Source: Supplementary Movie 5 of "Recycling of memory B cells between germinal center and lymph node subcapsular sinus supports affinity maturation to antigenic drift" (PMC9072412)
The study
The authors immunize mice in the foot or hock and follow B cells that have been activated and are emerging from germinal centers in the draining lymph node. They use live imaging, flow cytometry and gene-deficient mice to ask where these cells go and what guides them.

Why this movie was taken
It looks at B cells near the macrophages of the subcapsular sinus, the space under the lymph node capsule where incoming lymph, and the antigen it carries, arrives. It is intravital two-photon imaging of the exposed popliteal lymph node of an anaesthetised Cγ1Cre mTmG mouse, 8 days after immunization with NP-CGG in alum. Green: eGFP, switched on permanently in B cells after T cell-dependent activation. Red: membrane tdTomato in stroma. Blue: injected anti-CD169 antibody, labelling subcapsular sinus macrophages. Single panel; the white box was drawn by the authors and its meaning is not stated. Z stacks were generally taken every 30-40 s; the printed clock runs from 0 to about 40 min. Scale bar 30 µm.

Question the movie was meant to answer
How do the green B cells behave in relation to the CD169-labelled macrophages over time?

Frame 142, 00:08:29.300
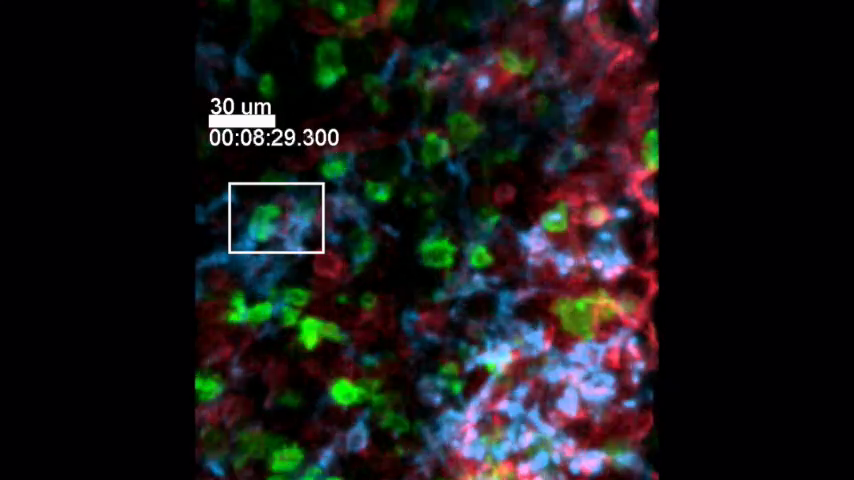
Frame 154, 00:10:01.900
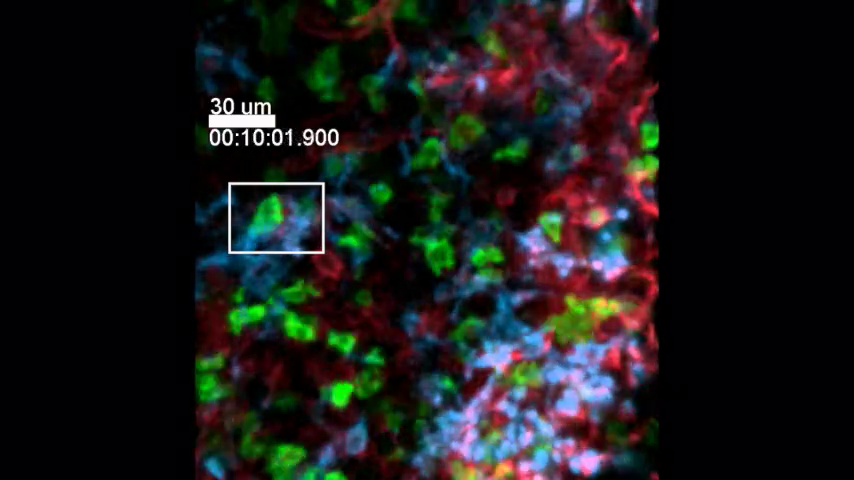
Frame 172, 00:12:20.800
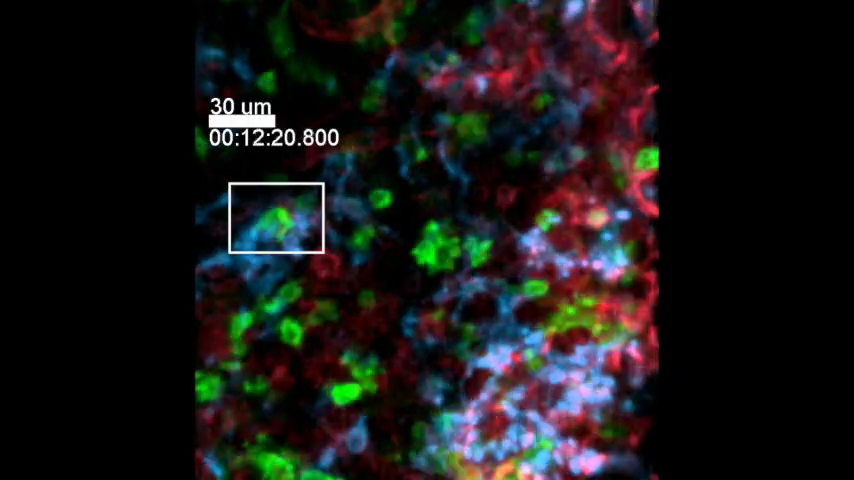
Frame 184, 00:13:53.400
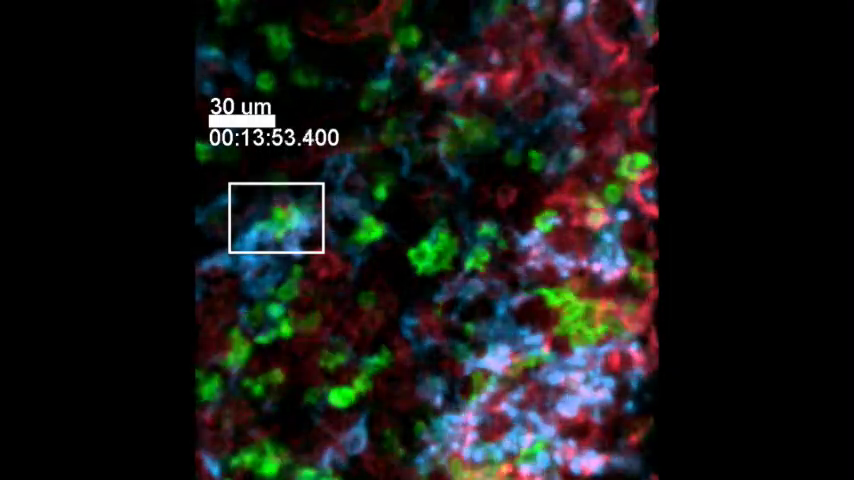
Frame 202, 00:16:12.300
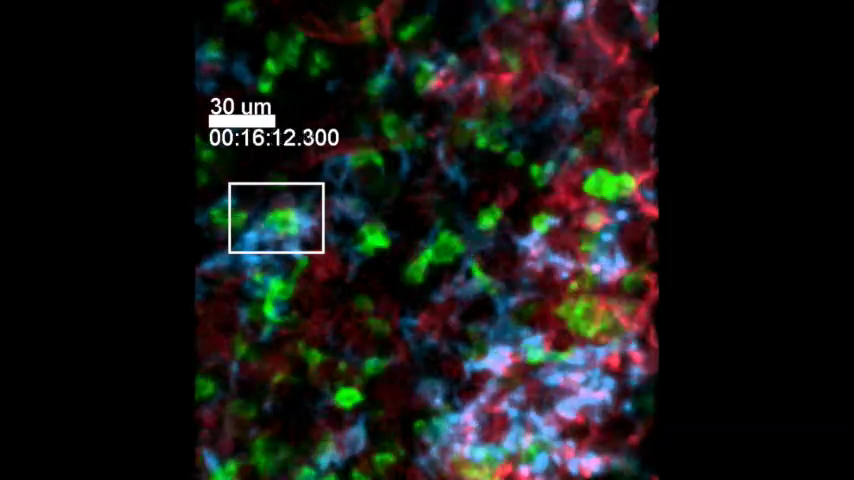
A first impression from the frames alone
Bright B cells first seen at the capsule-side edge appear to cross the stroma and move about 80 µm inward. Seen: bright eGFP cells sit at the extreme capsule-side edge from 7:43 to about 10:00. They are still against the stroma at 13:53-17:44. A bright body is then found progressively deeper at 19:17, 20:50, 22:22 and 24:41. If this is one cell, it covers roughly 80 µm in about 15 minutes, near 5 µm/min. The notes describe only its later crawl, not the full path from the edge. Inference: if the outer edge is the sinus or capsule, this is re-entry from the sinus side into the parenchyma, the opposite of simply reaching the macrophages and leaving. Two cells are together there around 16:12-17:44, so identity could switch, and the field edge may not be the sinus.

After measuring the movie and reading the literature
B cell crawls inward from lymph-node edge
In this one movie a bright immune B cell (or a tight pair) that came in at the picture's outer edge crawls about 70-80 µm inward across a macrophage-rich layer, which fits the return from the lymph space that the paper itself already reports but does not prove it here.

What cannot be tested comes first: no lumen marker or raw 3D stack is available, so crossing of the sinus endothelium and arrival in the follicle stay inferred, as does the chemokine cause.

The movement itself is real: one inward-travelling body in one movie. The clip holds 52 true timepoints 46.3 s apart. The right border is empty at 6.9 min; green bodies then appear, sliced straight by the data border, so they came from outside the field. After a pause and a crowded passage of two or three touching bodies, one separates and crawls inward until 24-25 min, then fades. It covers 70 µm net in 10 min, or about 80 µm from the border. Drift and clipping are too small to explain it. Surrounding stromal red falls from over 50 to 12 at 20 min. Of nine track fragments starting near that border, one goes inward and eight stay.

Single-cell identity is weaker than the movement. Automatic linking breaks at 13.9 min and I bridged it by eye. The body is twice its neighbour's area and may be a pair. A swap among the edge cells would leave the direction unchanged; a cell rising from another depth would not.

Is the border sinus-side? Probably. Movie 7 contains the same recording, registering at about 0.9 against at most 0.51 for unrelated panels, labelled "SCS floor" with the lower-right corner "Within SCS". But the label also covers the end of the track, with CD169+ cells further inward. Crawling along an obliquely cut sinus floor is the main rival.

The biology is the paper's central claim. Its title and abstract announce recycling; Fig. 2b and 2d show re-entering cells; Supplementary Fig. 1 and Movie 2 draw inward tracks in three recordings; Fig. 4g counts them and shows fewer without ACKR4. Supplementary Fig. 7 uses this movie but enlarges only the boxed contact. Two-way sinus exchange was filmed earlier for innate-like lymphocytes (PMC5017864).

What remains is one unannotated example of a reported behaviour. The divergence of two neighbours, one inward and one back to the edge, is a single pair with a weak link. A population-wide inward flow was not shown: one tracker failed its positive control.

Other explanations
1) Crawling along or under an obliquely cut SCS floor with no endothelial crossing, about 30%. For: the authors' SCS-floor label covers the end region, CD169+ cells on both sides. Against: sharp loss of surrounding red at 20 min.
2) The inward body is not a cell first seen at the border, about 10%. For: merged bodies 14.7-17.0 min, failed back-linking and split track at 13.9 min, possible entry from another depth. Against: by eye the bright bodies are followed in from the border with no other bright source.
3) Drift, focus or saturation artefact, under 2%: drift at most 0.5 px per step, clipping at most 5%.
Population-wide inward flow: untested. The blob tracker missed the visible lead, so its near-zero mean shift (0.5-2.1 µm, if anything outward) does not count; border fragments gave 1 of 9 going inward, which does not favour a general flow.

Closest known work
Nearest: PMC9072412 (source, passages opened). Same cells, same mouse, same event, tracked and counted. Left as new: only one more unannotated example.
PMC5017864 (opened): innate-like lymphocytes filmed crossing from SCS to parenchyma and back in popliteal node, crossings counted, return needing LFA1/ICAM1. Same movement, different cells.
PMC6105623 (opened): memory B cells patrol the subcapsular region and contact SCS macrophages; the passages I read do not describe re-entry from the lumen.
PMC7048855 (abstract only): lymph-borne activated T cells leave the SCS guided by chemokine receptors.

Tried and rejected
Automatic blob tracking for net inward flow: failed to recover the visible lead, so not counted. First registration to Movie 7 reached only 0.45; repeated on a sub-window with null panels it reached about 0.9. Border-start overlap tracking did recover the lead's inward stretch but broke at 13.9 min. Cell division as origin of the two late bodies: not supported, overlap explains it as well.

